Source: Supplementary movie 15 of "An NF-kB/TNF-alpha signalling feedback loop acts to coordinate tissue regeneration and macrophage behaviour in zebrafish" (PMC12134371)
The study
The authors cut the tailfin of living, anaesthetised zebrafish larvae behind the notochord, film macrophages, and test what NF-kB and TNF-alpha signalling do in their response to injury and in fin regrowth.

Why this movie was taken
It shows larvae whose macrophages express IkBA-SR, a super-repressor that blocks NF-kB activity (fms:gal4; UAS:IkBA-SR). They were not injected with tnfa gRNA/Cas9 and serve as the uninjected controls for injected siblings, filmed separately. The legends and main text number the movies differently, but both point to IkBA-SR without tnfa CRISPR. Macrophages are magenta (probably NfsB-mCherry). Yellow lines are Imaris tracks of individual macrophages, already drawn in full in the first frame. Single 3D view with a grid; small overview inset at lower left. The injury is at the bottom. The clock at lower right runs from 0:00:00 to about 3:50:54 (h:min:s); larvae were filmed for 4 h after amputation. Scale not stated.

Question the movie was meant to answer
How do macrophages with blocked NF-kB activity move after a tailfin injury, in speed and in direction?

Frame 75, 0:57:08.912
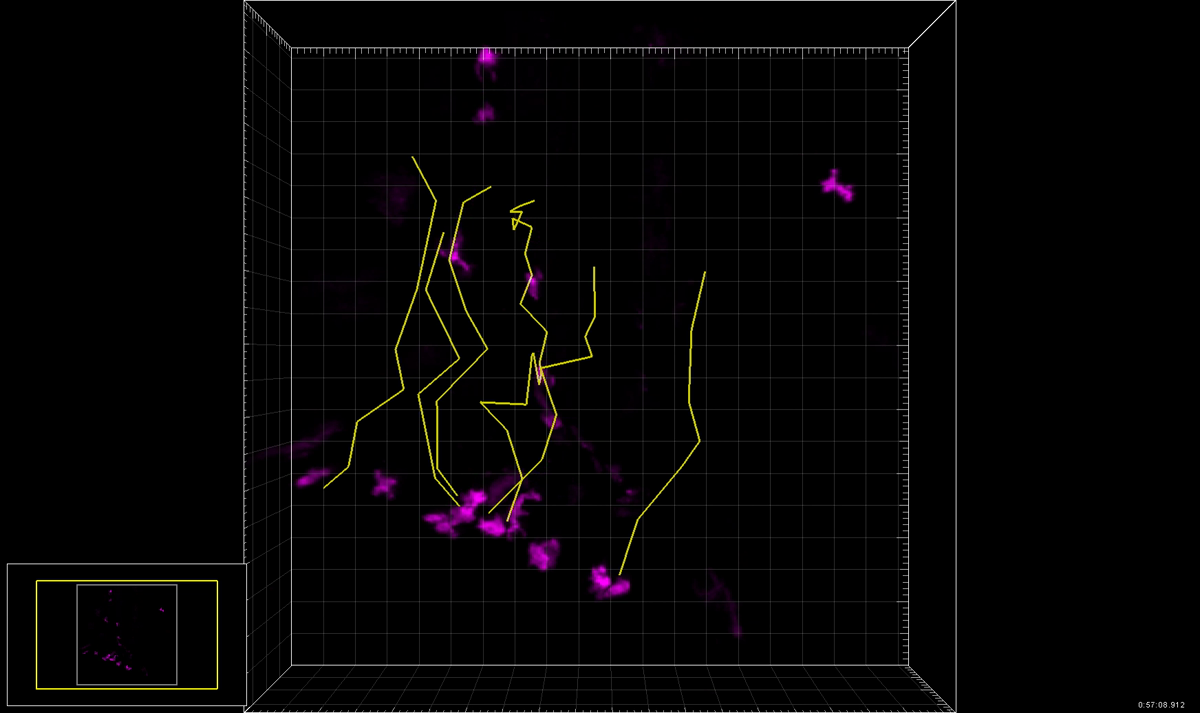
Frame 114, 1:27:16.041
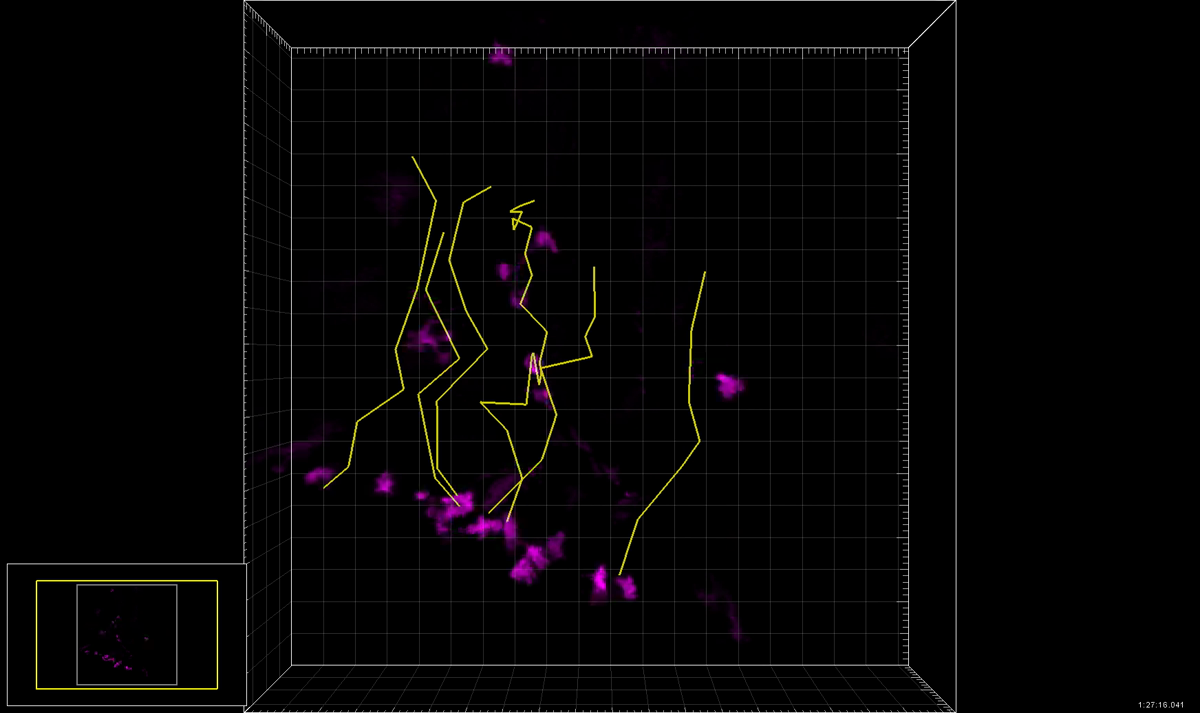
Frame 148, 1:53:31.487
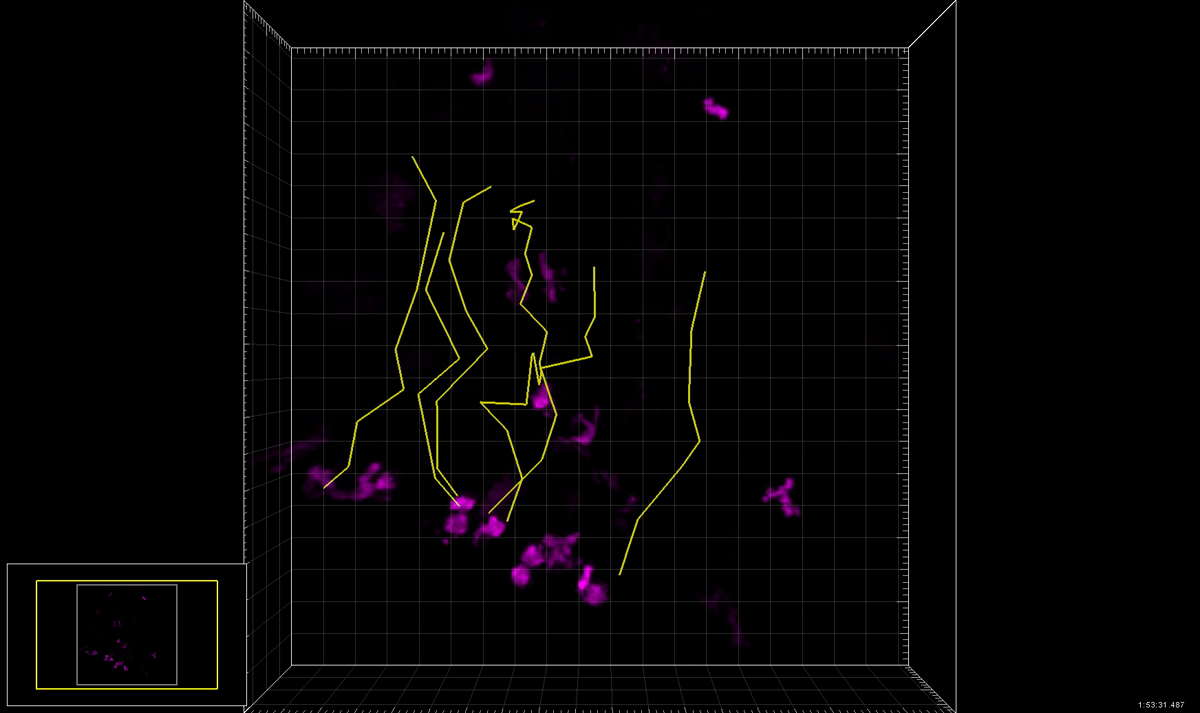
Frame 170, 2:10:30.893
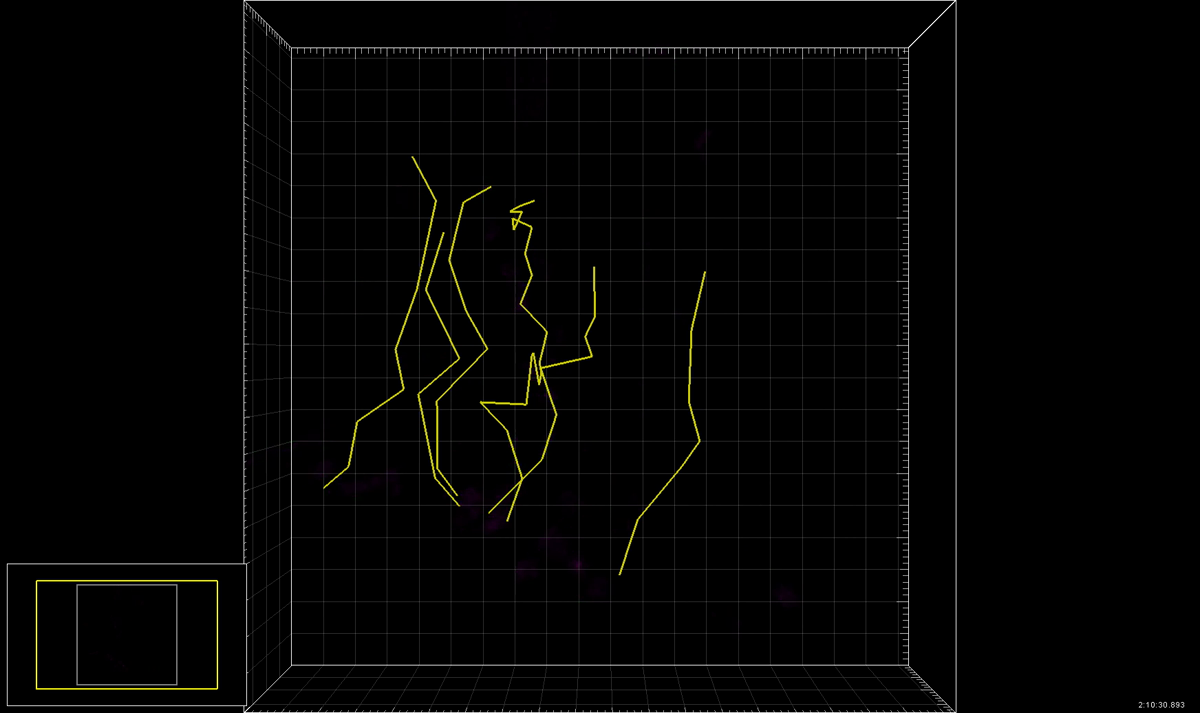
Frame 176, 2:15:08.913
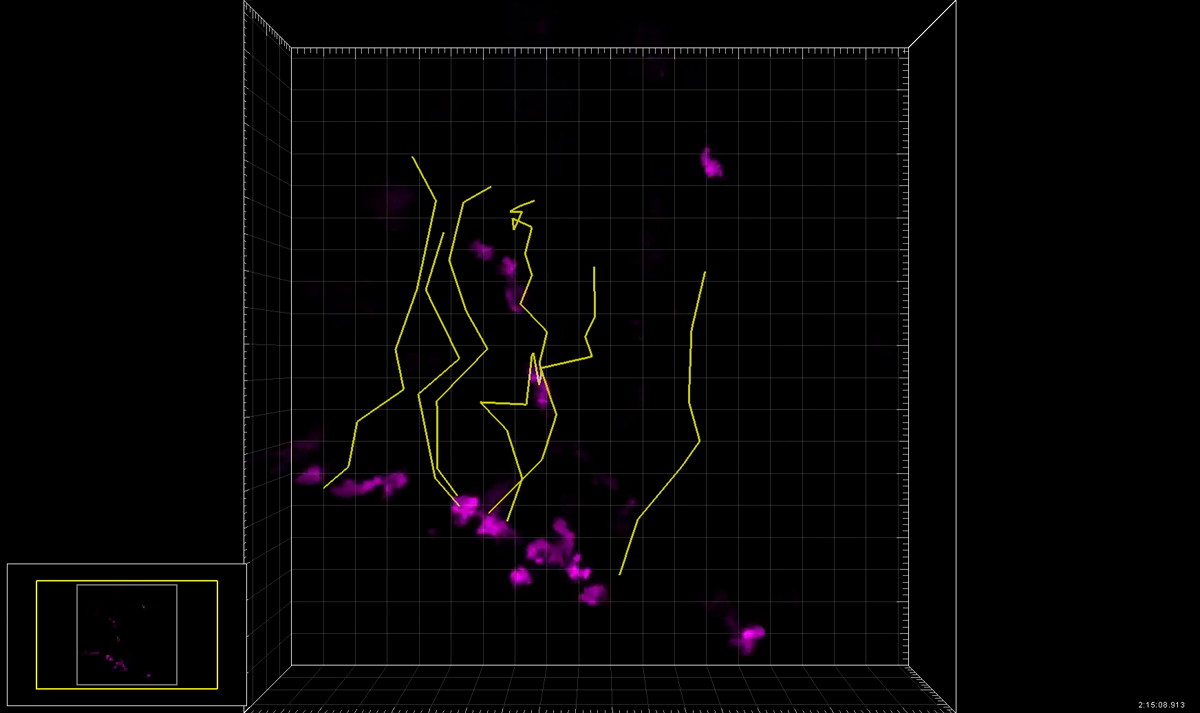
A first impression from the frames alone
A fixed site well short of the wound seems to hold macrophages for more than two hours. Seen: from about frame 69 to frame 250, nearly every displayed time point outside the two signal lapses shows one or more bright bodies at almost the same mid-fin spot, while other cells pass by or reach the row. Two early tracks cross there with back-and-forth or sideways segments, and a touching pair met there at about 0:18. The occupants change shape and are sometimes joined by others. Known: resident macrophages can pause at debris, vessels, sensory organs or nerve endings. Inference: a local stop cue (debris, a dying cell, a vessel loop, a neuromast or a matrix pocket) may compete with the wound. One NF-kB-blocked cell simply losing its guidance is the alternative. This would help explain the mid-fin stalls that position alone could not explain.

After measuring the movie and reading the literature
Three macrophages park mid-fin instead of reaching wound
In one cut zebrafish tail, three neighbouring immune cells stayed for one and a half to nearly three hours in a line in the middle of the fin, about 100 micrometres or more from the wound, while other cells went past; by eye, similar resting cells appear in three of five other movies, including an uncut fin, and why they stop is untested.

What cannot be settled comes first: the movie has no landmark, depth or cell-death label and shows one larva, so why cells stop is untested.

In this cut fin macrophages gather in a row at the wound, but some do not complete the trip. The first reader saw a bright body at one mid-fin spot for over two hours and proposed a fixed stop site. The stop is real; the single site is not.

After discarding repeated frames (54 real time points) and correcting tissue drift, the spot resolves into two neighbouring bodies about 17 um apart, seen together at 15 of 17 usable time points while both were followed. One stays 96 min, the other 157 min, to the end. A third, about 40 um trunkward in the same column, stays 170 min. All three keep within a median of 4-6 um of their own positions, while one moving cell covered about 4 um per minute. They are not frozen: they step 0.6-1.2 um per minute and shift 11-22 um end to end, and identities could swap when other cells pass. A late shift of the column toward the wound is tissue drift. Other cells used the zone at 9 of 9 time points in the first 39 minutes. The longest stay in the dwell map, 35 of 52 time points, lies in this midline band against at most 7 outside it, but the map leaves out the wound row and the top, where another cell loitered for roughly 45 minutes. Distances use a scale inferred from Fig. 6D.

Blocked NF-kB is not needed for parking, judging by eye: similar cells appear in 3 of 5 other movies, all without the super-repressor. An uncut fin has one for over four hours, though it moves with the axial tissue and not with the fin; a cut fin has a ring-shaped one for 2 h 13 min; an uninjected cut fin has several. Two movies are uninformative. Whether parking is more frequent with the block was not measured.

My reading, inferred and about even odds, is ordinary heterogeneity: some cells rest or digest on the axial route. Wild-type larval macrophages in the brain slow after engulfing debris and recover within 4 h (PMC4819607). A shared local cue remains possible, but the midline is also a main route.

The passages read do not mention parked cells, and Fig. 6D shows bodies and zigzag tracks there but plots only means. Dwell maps from all six larvae per condition, with brightfield and a death label, would decide.

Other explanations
1) A fixed local stop cue (debris, dying cell, vessel, neuromast, notochord end). For: the longest dwell is in one midline band, earlier cells used the same zone, A and B are adjacent. Against: at least two stops about 40 um apart, not one site; the midline is also a main route, so traffic inflates occupancy; another cell loitered at upper right off the midline; no landmark; 1 larva. About 30%.
2) NF-kB-blocked cells losing guidance. For: genotype of this larva. Against: parked cells without IkBA-SR in S8, S13 and S17 (by eye); the paper's IkBA-SR cells are more directional. Rates were not compared, so a higher frequency with IkBA-SR is not excluded. About 10%.
3) Projection, identity swaps, drift, static pigment or fin cells, display effects. For: one 3D view, real drift, repeated frames, nearest-peak tracking. Against: bodies arrive as motile branched cells, then keep station with the tissue. Overlap at different depths is not excluded. About 10%.

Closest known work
Nearest opened: PMC4819607 (keyword passages). In larval zebrafish brain, wild-type macrophages that engulf debris become vacuolated, slow down, and revert within 4 h; snapc1b mutants stay immobile. Same: hours-long arrest of single macrophages in larval zebrafish. Left as new: only the setting, a midline file of 3 parked cells short of a fin wound in 1 larva, with no vacuole shown.
PMC6413720 (abstract opening in search; opened by keyword but no passage returned): peripheral and haematopoietic macrophages migrate differently before and after tail amputation. Whether it shows parked cells was not checked.
PMC9285731 and PMC7820375 (abstracts only): macrophages at the lateral line and injured neuromasts; no neuromast label here.
PMC8060507 (abstract only): fly macrophages prioritise between corpse clearance and wound cues; different animal.

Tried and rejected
Repeated frames removed, so evidence is 54 time points, not 300. The raw kymograph suggested all midline cells leave together after about 200 min; static features move likewise, so this is drift. Fixed-template drift failed after about frame 215 and was replaced by sequential tracking. Raw occupancy is dominated by the wound row and static streaks, so was not used alone. Time axes in checks overstate minutes by about 6%; durations are from a check. No random-placement null could be built from one larva. Compact shape and the S13 and S17 matches were judged by eye, not measured.

